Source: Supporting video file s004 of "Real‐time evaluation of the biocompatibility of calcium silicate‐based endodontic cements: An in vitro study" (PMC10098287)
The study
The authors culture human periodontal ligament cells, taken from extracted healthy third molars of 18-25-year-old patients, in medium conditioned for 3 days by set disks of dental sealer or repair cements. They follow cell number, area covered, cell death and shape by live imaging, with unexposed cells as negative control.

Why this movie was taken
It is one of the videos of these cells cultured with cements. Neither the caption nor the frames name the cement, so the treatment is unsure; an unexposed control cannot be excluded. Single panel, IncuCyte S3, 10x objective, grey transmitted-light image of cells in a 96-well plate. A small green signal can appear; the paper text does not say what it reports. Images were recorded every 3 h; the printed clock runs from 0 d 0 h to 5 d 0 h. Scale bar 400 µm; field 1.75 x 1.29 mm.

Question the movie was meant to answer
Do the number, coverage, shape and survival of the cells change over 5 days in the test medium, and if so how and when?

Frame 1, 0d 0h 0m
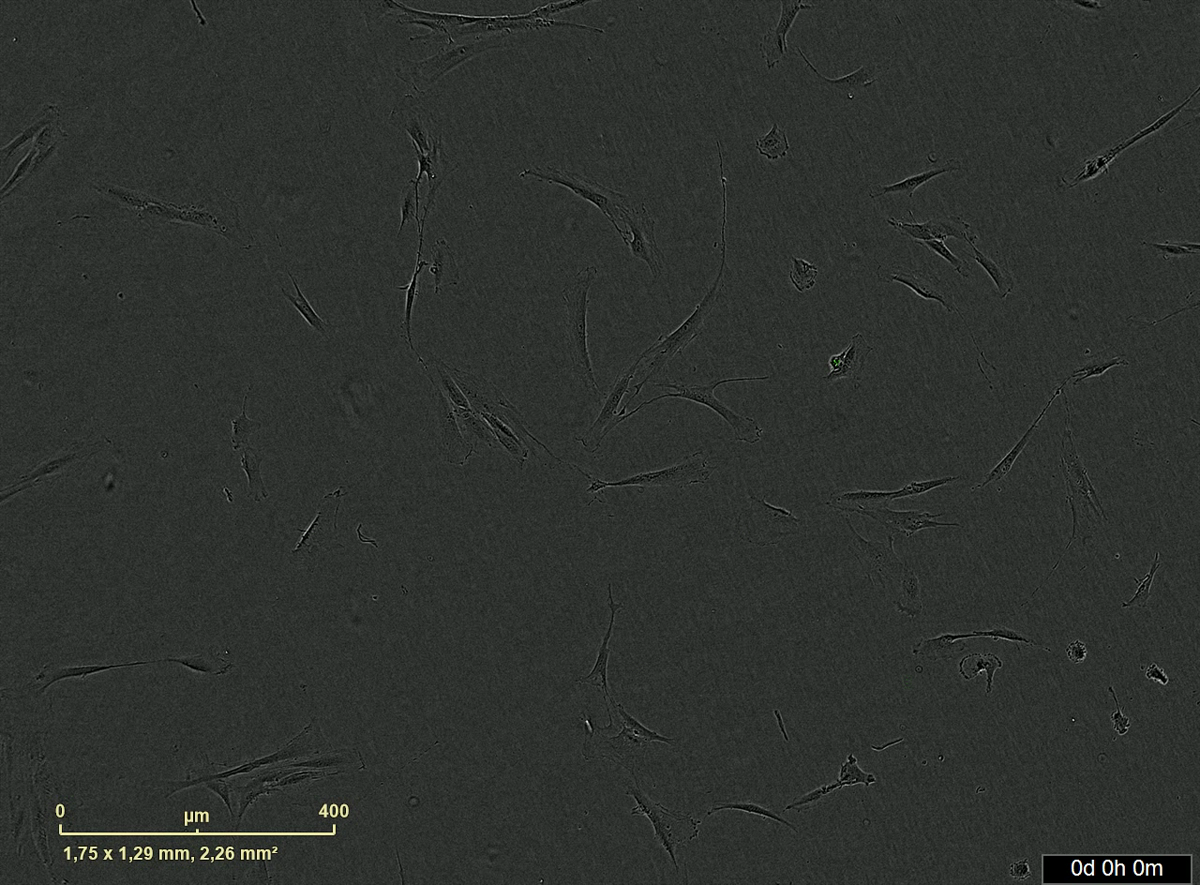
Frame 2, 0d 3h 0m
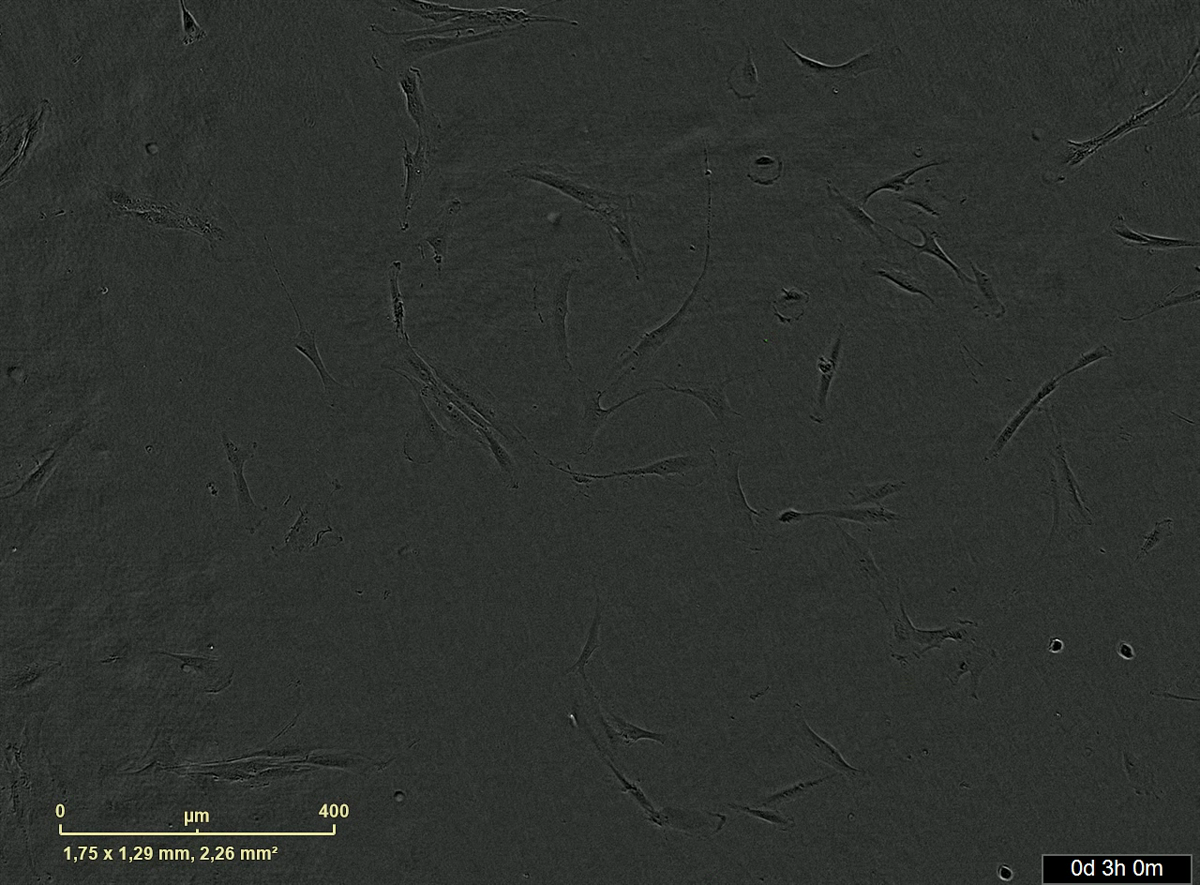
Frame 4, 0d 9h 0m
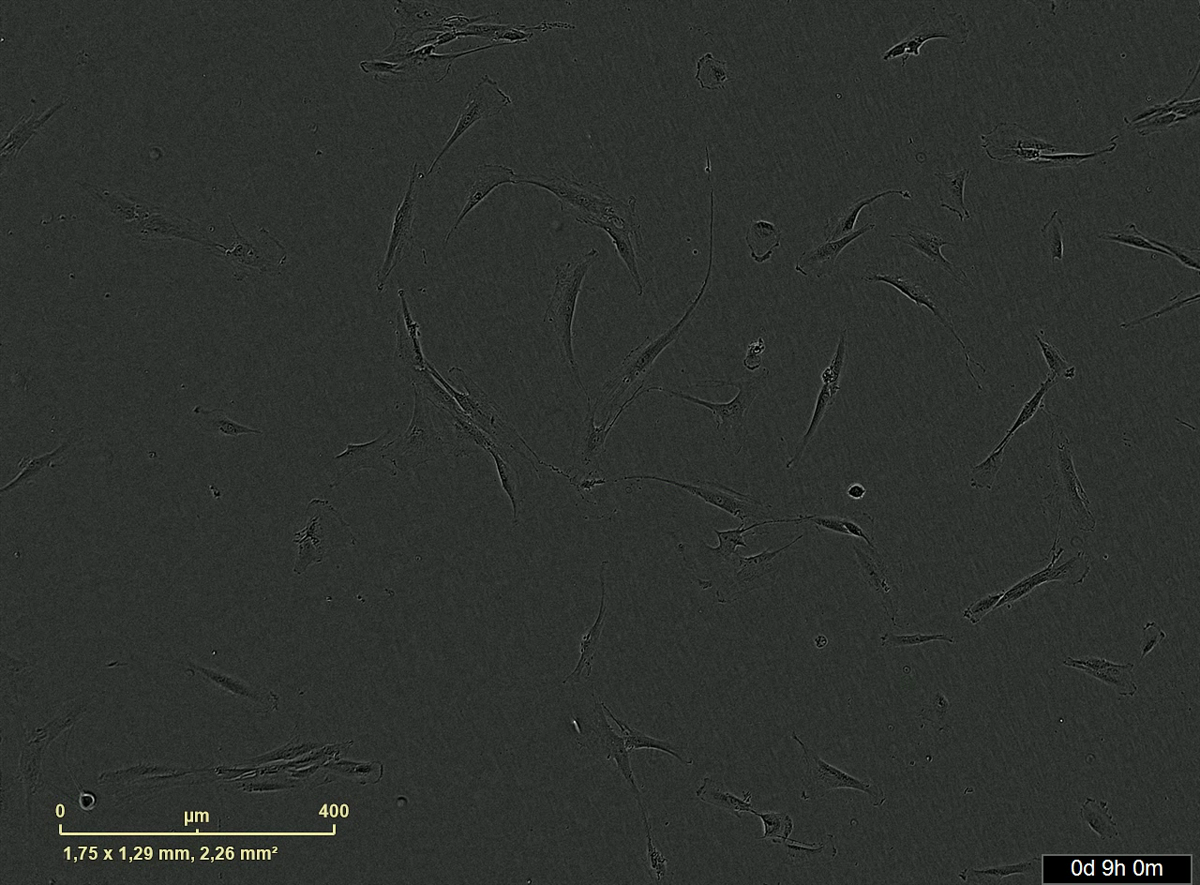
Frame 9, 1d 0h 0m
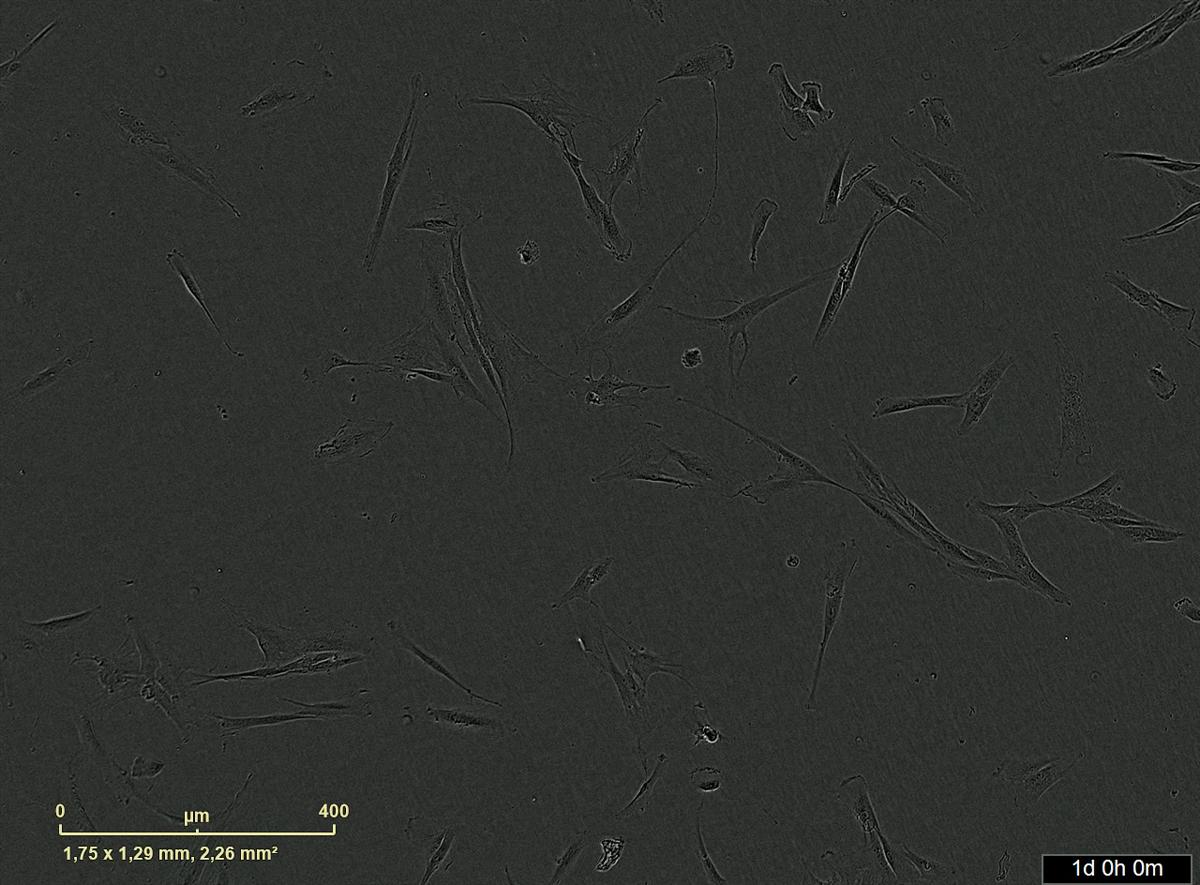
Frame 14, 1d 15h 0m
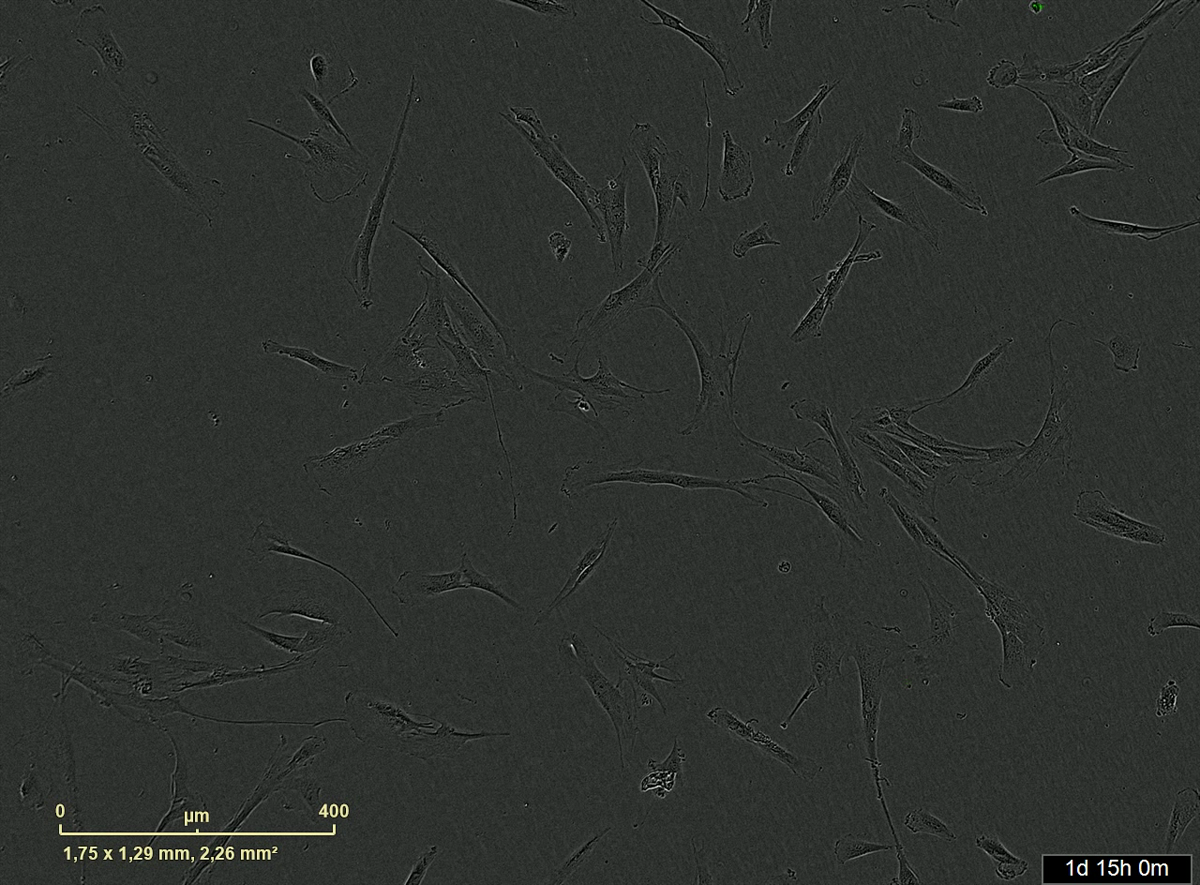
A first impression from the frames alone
The later meeting-point cell may be the same branched, nearly sessile cell present from the start. Seen: a cell with three or four thin processes occupies roughly this place at time zero. Allowing for the 12-15 h field shift, a similar branched cell lies within several tens of micrometres in nearly every frame to 5d, while neighbouring spindles travel much farther. The notes call it a hub only from 3d 21h. Known: periodontal ligament cultures are mixed and include progenitor and perivascular-like cells. Inference: one long-lived, slow, branched cell type could organise its surroundings. Successive cells occupying the same crowded place is the alternative, because identity is not certain at 3 h sampling.

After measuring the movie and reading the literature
Hub cell probably persists but slowly moves
One branched human ligament cell can probably, though not certainly, be followed for five days until neighbours meet at it, but it drifts about 0.18 mm, and all seven neighbours that I compared by hand moved less, so nothing marks it as a specially stationary cell.

The deciding tests could not be run: no nuclear label, no imaging finer than 3 h, no markers, no unselected sample of tracks. What follows is one cell in one film, read by hand.

The question was whether the branched cell at which others meet late in this film is the one seen at time zero, and whether it is a slow, special type. The first half is probably right. The second is not supported.

A bright mark fixed to the plate corrects for stage movement, including the 77-pixel jump between frames 5 and 6. In the stabilised images one nucleus, often showing two nucleoli, can be followed from the three-armed cell at 0 h, through Y and X shapes, to the star-shaped cell of days 4 and 5. No division was seen. In frames 20-25 flat neighbours overlap and another nucleus comes close; identity there is inferred.

The cell ends 181 um from its start, along a path of about 520 um. It does rest: it hardly moves in frames 5-10 and shifts only about 42 um in frames 14-28. In two 24 h windows, when it was moving, it went about 98 and 84 um, and 7 of 7 neighbours measured by hand went less, 10 to 64 um. They were chosen because they could be followed, so this refutes a blanket claim that neighbours travel farther but gives no population average; some small dark cells roam much farther. Two results point the other way. The only branched neighbour measured was the slowest of its window, and the automated tracker ranked the hub slowest in frames 6-14, though it had visibly lost the cell.

One neighbour matters most. A plain spindle at frame 6 stayed within about 100 um to frame 40, put out side processes from frame 16 and ended flat and many-armed. So a spindle can become branched and rest more firmly than the hub; this is shown once. That branching is generally a passing state is inference.

The other films do not settle it: two show heavy death, and the healthy one was viewed only briefly.

The paper reports averages and no single-cell tracking. Figure 3c,d appears to show this field and names it ProRoot MTA; Figure 4 shows near-zero death there. The nearest work, on marrow stromal cells, found a spectrum rather than discrete types; in fibroblasts larger cells are slower. The best reading is one persistent, slowly drifting cell in a filling culture, of low interest.

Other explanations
1) A distinct branched, slow cell type (pericyte-like, progenitor or myofibroblast) that organises its surroundings: about 7%. For: long presence, no division seen, multipolar form, still spells, and the one other branched cell measured (D) is slow. Against: it moved further than 7 of 7 compared neighbours; 1 spindle became branched and stayed put better. Markers and attraction of neighbours are untested.
2) Several cells successively take the place: about 15%. For: 3 h sampling, crowding in frames 20-25, second nucleus in frame 24. Against: a similar two-nucleolus nucleus lies within about 10-25 px before and after, and the second nucleus is probably a passing cell. The special-type reading would fail here too.
3) Stage-shift artefact making the cell seem fixed: excluded by the plate mark.
4) Effect of the cement (remaining few per cent): untestable; no control movie is identified. Figure 3c,d matches frames 1 and 41 by eye, so this well is very probably ProRoot MTA.

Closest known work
Nearest: PMC6447157 (opened at matching passages): bone marrow stromal cells followed singly for 4 days; slow and fast lineages and non-dividing cells coexist, and properties form a spectrum rather than distinct subpopulations. Same: days-long single-cell following of mixed stromal cells. Differs: tissue, 15 min sampling, no hub. Left as new: only one example of a ligament cell that becomes a meeting point.
PMC13192779 (preprint, opened at matching passages): in migrating fibroblasts larger cells move more slowly, outline solidity does not correlate significantly with speed, and about 75% of cells change force state. Differs: hours not days, traction assays.
PMC6527381 (opened at matching passages): human periodontal ligament cells tracked over 15 h; hyaluronan lowers speed and distance. No branched class in the passages read.
PMC11925893 (not opened, abstract only): CD146-positive fractions vary between donors; bears only on the marker idea.

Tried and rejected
Phase correlation as the only drift measure was replaced by the plate mark because cell movement biases it. Automated template tracking was rejected: it visibly lost the hub and its scores match empty background; its first-window ranking (hub slowest) went against my reading and is reported above. The look for hubs in s003 was by eye and too short to count either way. A first impression that the extra strand at frames 13-17 marked a division was not supported: no rounding or paired daughters were seen around it.

